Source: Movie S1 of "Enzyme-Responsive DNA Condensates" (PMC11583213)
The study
The authors build cell-free, membrane-less droplets (condensates) from four-armed DNA nanostructures ("nanostars"). Each nanostar carries a DNA "anchor" strand to which nucleic-acid substrates for enzymes can pair. They study how substrates and enzymes behave in these condensates.

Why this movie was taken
It is the substrate-loading step, before any enzyme is used. A 40 nt RNA strand fully complementary to the anchor, labelled with Atto 488 and shown in magenta, is added at 200 nM to pre-formed condensates (200 nM nanostars and anchors). No enzyme is mentioned for this step. There are no living cells. Three panels, apparently left to right: bright-field, epifluorescence of the labelled RNA (magenta), and their overlay. Buffer with 10 mM MgCl2 and 0.05 M NaCl, pH 8.0, 30 °C. The printed clock runs from 0 to 120 min over 121 frames, so about 1 min per frame. Scale bar 10 µm. The small dark objects are not identified in the paper.

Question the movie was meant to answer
How is the labelled RNA distributed in and around a condensate over time after it is added?

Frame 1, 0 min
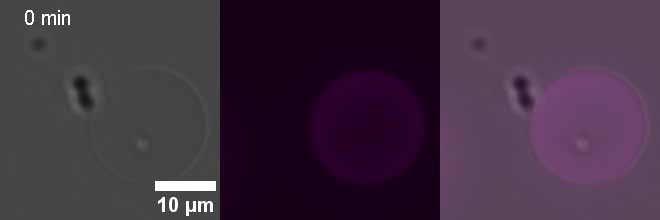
The droplet is a porous network of four-armed DNA nanostars, held together in related designs by weak base pairing between sticky arm ends (PMC10907372). It has no membrane, so a short RNA can enter through the mesh. Each nanostar carries an anchor strand, and the 40 nt RNA should pair with it along its full length; at 30 °C with 10 mM magnesium, such a duplex would hardly come apart. With RNA and anchors both at 200 nM, nearly all the RNA could in principle be bound. The experiment asks how capture at the surface, diffusion inward and exchange between anchors set where the RNA ends up.

At clock zero, loading has already begun. The condensate, a smooth sphere about 19 µm across, holds more labelled RNA than the surrounding buffer, and its outer zone is brighter than its centre. Epifluorescence collects light through the whole depth, so a uniformly filled sphere would look brightest in the middle; the dim centre therefore points to RNA concentrated near the surface, in a shell probably only 1 to 2 µm deep. Probably the first strands in are caught by the outermost free anchors, leaving the core largely unloaded. The dark bodies beside the droplet show no RNA enrichment, and their identity is unknown.

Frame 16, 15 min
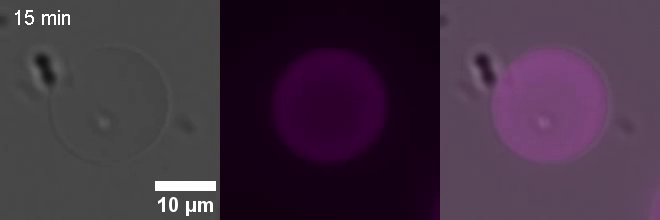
The condensate keeps capturing RNA from the buffer, and its Atto 488 signal climbs gradually over these 15 minutes rather than in a burst. The outer zone remains brighter than the centre. The centre also brightens, but some of that light must come from loaded material above and below it, so this is not yet proof that RNA has reached the core.

A free 40 nt strand moving through an open mesh would probably cross the 9 to 10 µm radius within a minute or so. The lasting gradient therefore suggests that anchors trap incoming RNA near the surface, leaving inward spread to slow exchange between anchors or to nanostars carrying their RNA inward. A poorly accessible core could look similar.

The droplet stays round and about 19 µm wide, so loading causes no visible swelling or break-up. Signal at the edge of the field probably belongs to neighbouring condensates competing for the same RNA.

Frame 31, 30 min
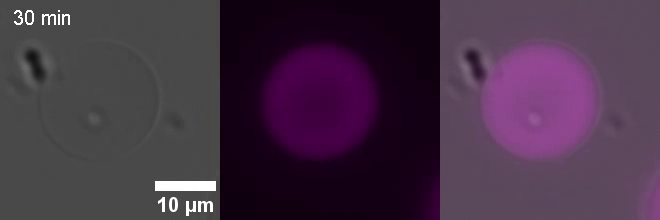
The condensate is still taking up RNA, and the loaded zone now reaches deeper. Over these 15 minutes its Atto 488 signal climbs steadily, by a little over 1% of the present level every minute at the least, and the dim core narrows while the outer band broadens. The supply of unbound RNA is therefore not yet exhausted. Probably the anchors are so concentrated in the droplet that filling them from a 200 nM solution takes a long time.

Two routes could carry the loaded zone inward. If outer anchors fill up, later strands must pass them to reach free ones, moving a front toward the centre. Alternatively, RNA-bearing nanostars or strands mix inward gradually. The outer zone itself keeps brightening, but much of that is expected when a shell thickens above and below the focal plane. The brightness profile now fits a fairly evenly loaded shell around a poorly loaded core, with a soft inner boundary about 3 µm below the surface against nearly 2 µm at 15 minutes, better than a smooth decay from the surface. That favours a blurred front moving inward, though the depth projection makes this an inference.

The droplet stays round and widens by only about 1%, to about 19.4 µm, so its network accommodates the RNA without visible rearrangement.

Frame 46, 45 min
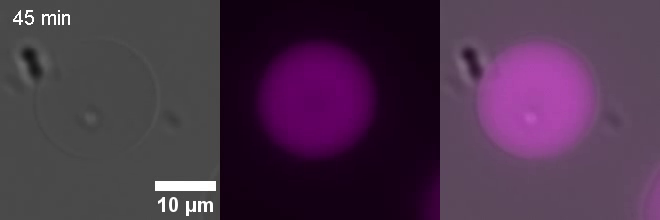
The RNA has now spread through most of the condensate's depth while loading continues. The Atto 488 signal climbs at a steady pace with no sign of a plateau, and the dim core shrinks and fades until only a trace remains. The centre gains more than the outer zone. Comparison with a loaded shell suggests that anchors at middle depth are filling now, so the soft boundary of the loaded zone has moved to about 4 µm from the centre. That leaves only a small fraction of the volume poorly loaded, and the very middle is probably still behind: an evenly filled sphere should look brightest there, whereas this droplet looks almost flat.

Uptake does not slow as the loaded zone thickens. If passage through already loaded network were the main obstacle, uptake should fall as that path lengthens. Arrival of RNA at the droplet, or its capture at the moving boundary, therefore probably sets the pace. The advance is far slower than a free strand would diffuse, and it fits a blurred inward-moving front better than simple mixing from the surface, though out-of-focus light limits how well the two can be told apart.

The droplet is also swelling slightly: its outline widens by nearly 2%, to about 19.7 µm, while it stays round. In other DNA condensates, pairing of added strands stiffens the chains, adds charge and swells the network (PMC12373509); something similar may be happening here.

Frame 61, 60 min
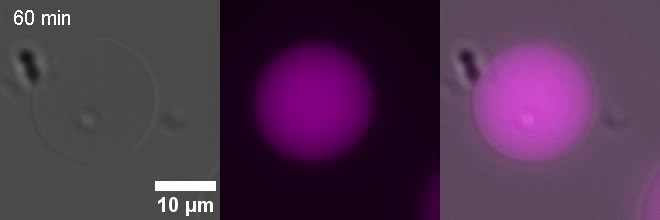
The RNA has now reached the core: the last trace of a dim centre is gone by about 50 minutes, and by 60 minutes the Atto 488 signal is brightest in the middle and falls toward the edge. The profile is close to what an evenly loaded sphere should give when light is collected from all of its depth. That rules out a lasting RNA-free core, although the projection constrains the loading of the very centre only loosely.

RNA is still being added, mostly to the remaining inner anchors, since the centre gains most. Net uptake nevertheless slows markedly after about 55 minutes, just after the core has filled. This is what would be expected if free anchors are running low, and falling free RNA could add to it because the two were supplied in equal amounts.

The droplet stays round but keeps swelling by a little over 1%, to about 20 µm. Its swelling accompanies loading, and the bright-field spot and neighbouring dark bodies keep their appearance, so a focus change is an unlikely cause. The network apparently loosens a little as anchors become paired and charged RNA is added. The bright spot in the overlay matches a bright-field feature and is not a local RNA concentration.

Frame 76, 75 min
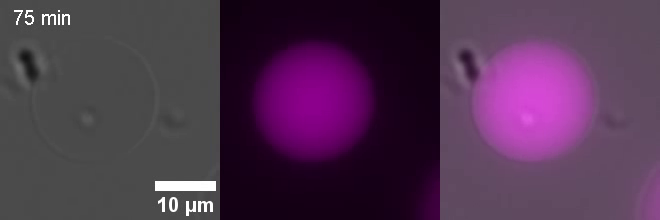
The condensate is still gaining RNA, but only slowly. Its Atto 488 signal rises by about 5% over these 15 minutes, most of it before about 68 minutes, and the slowing that began near 55 minutes continues. The dome already present at 60 minutes becomes slightly steeper while the outer zone stays about level. The last anchors near the centre are probably filling. The projection weakens that reading, because the light path is longest through the centre, so an even rise throughout the volume would also add most signal there.

The outer zone does not visibly dim as the centre brightens. Simple transfer of RNA from outer to inner anchors therefore seems unlikely to explain the whole gain, and some supply from the buffer probably continues.

Anchors filling up, RNA running low in the buffer, or some dye bleaching could each produce the slowing. The droplet stays round, and its swelling also slows: the outline gains about 1%, reaching about 20.2 µm. That loading and swelling slow together supports a link between them, but does not prove that one causes the other.

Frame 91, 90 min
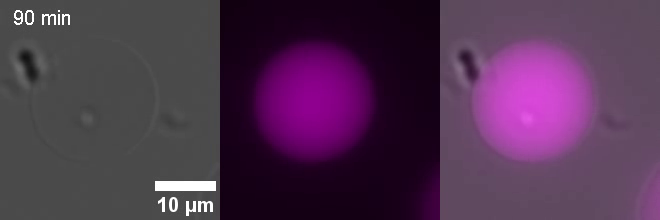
Net loading has nearly stopped: the condensate's Atto 488 signal gains only 1 to 2% over these 15 minutes, so the slowing seen at 75 minutes has become a near-plateau. With RNA and anchors supplied in equal amounts, free anchors and free RNA should run low together, so a plateau is expected as pairing nears completion. Slow uptake offset by dye bleaching could look the same.

The centre stays brightest and the outer zone does not dim; both rise by about the same small fraction. The shape of the profile matches an evenly loaded sphere, so there is no sign that RNA is still moving from outer to inner anchors. Exchange between anchors or mixing of nanostars may continue, but between evenly labelled regions it would be invisible.

The droplet keeps its RNA, as expected for a 40-base-pair duplex that rarely opens at 30 °C. It stays round, and its swelling has stopped along with net loading, at a width of about 20.2 µm.

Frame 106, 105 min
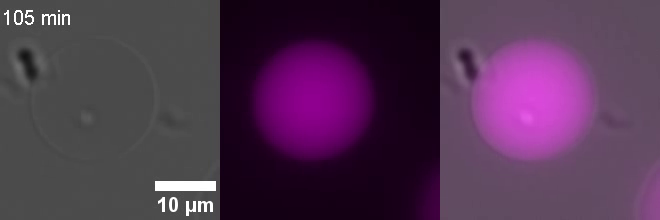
The condensate has settled into a nearly steady loaded state. Its Atto 488 signal stays level through these 15 minutes and keeps the centre-bright dome of an evenly loaded sphere. Its outer zone and centre hold the same proportion, so any remaining inward evening-out is now too slow or too small to see.

A second nearly flat interval strengthens the case that net capture is nearly over, probably because free RNA and accessible anchors have both run low. It does not show that every anchor is filled, and slow uptake could still be hiding modest bleaching.

A level signal also need not mean a static interior: nanostars may keep swapping sticky-end partners and carrying RNA around, but mixing of evenly labelled material is invisible here. The droplet shows no obvious net loss of label and stays round and unchanged in size over this interval, so the loaded network appears stable without enzyme.

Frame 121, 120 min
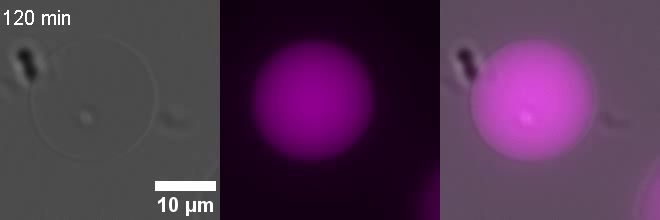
The condensate ends the movie in the loaded state it had reached by about 90 minutes, with little or no net gain or loss of RNA over these last 15 minutes. Its Atto 488 signal stays nearly level and brightest in the middle, and the outer zone neither dims nor recovers beyond frame-to-frame variation. A third nearly flat interval makes a lasting balance more likely, with free RNA and reachable anchors probably both nearly used up, although slow bleaching hidden by slow uptake remains possible.

Across the two hours, the RNA first concentrated near the surface, then the loaded zone moved inward and reached the centre after about 50 minutes, and the RNA stayed distributed through the droplet. Capture by anchors probably kept later strands from reaching the core until the outer ones were largely occupied, but the movie cannot exclude strand exchange or mixing of whole nanostars. Nor does it give the fraction of anchors occupied.

The droplet remains round but is about 6% wider than at the start, roughly a fifth larger in volume if it swelled equally in all directions. Nearly all of that growth came while RNA was loading and none is visible now. Substrate loading therefore does not break up the nanostar network, but it probably loosens it.

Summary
The condensate is a membrane-less network of DNA nanostars, probably held together by sticky arm ends. Its anchors should pair with the 40 nt RNA almost irreversibly at 30 °C, so the droplet draws labelled RNA from the buffer. At 0 min it is already enriched, with a brighter outer zone and a dimmer core, as expected if the outermost anchors catch incoming strands first. The loaded zone then deepens: about 3 µm by 30 min and 6 µm by 45 min, judged by comparing the profile with a loaded shell. The dim core disappears by about 50 min, and at 60 min the profile is close to that of an evenly loaded sphere. Uptake runs at a nearly steady pace from about 10 to 50 min, slows after about 55 min, and is nearly level from 90 to 120 min, probably because free RNA and reachable anchors have both run low. The spread fits a blurred inward-moving front, in which anchors capture strands as it advances, better than gradual mixing from the surface. The droplet stays round and intact but widens by about 6%, almost entirely during loading.

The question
The RNA concentrates in the condensate, first near its surface, then fills it to the centre in about 50 min and remains there, while the surrounding buffer stays dim. The movie answers this clearly for the overall pattern: 0 and 30 min show the dim core, 60 min the filled droplet, and 90 and 120 min the plateau. It answers only partly in quantitative terms. Epifluorescence sums light through the depth, so the radial concentration has to be inferred. Without calibration or a bleaching control, anchor occupancy and residual free RNA are unknown. Only one condensate is seen in full.

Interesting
First, the condensate swells as it loads. Its bright-field outline widens from about 19.1 to 20.2 µm, mostly between 20 and 70 min, and stops when loading stops. In the companion movie with a 25 nt RNA the outline grows by about 1% or less, and in the RNase H movie a loaded condensate shrinks by about 4% within minutes as its RNA is removed. Added charge and stiff duplex probably expand the network, as reported for another DNA condensate (PMC12373509). I am fairly confident of the widening, less of its cause, since each condition is a single droplet. Confocal stacks with RNAs of several lengths and an unlabelled control would test it.

Second, uptake does not slow while the loaded zone thickens. That suggests RNA arrival or capture at the front limits the pace, rather than travel through loaded network. Yet the 14 nt RNA of a companion movie fills a somewhat smaller droplet's core in about 20 min, so strand length also seems to matter. Confidence is moderate; varying RNA concentration and droplet size would separate supply from transport.

Third, the bright-field spot keeps its place relative to the droplet to within about 0.3 µm for two hours, and the RNase H condensate keeps a non-round outline for 30 min. Both hint that the network flows very slowly. Confidence is low, because the spot may sit on the surface or glass and a droplet may be pinned there. Photobleaching labelled nanostars or embedding tracer beads would tell.

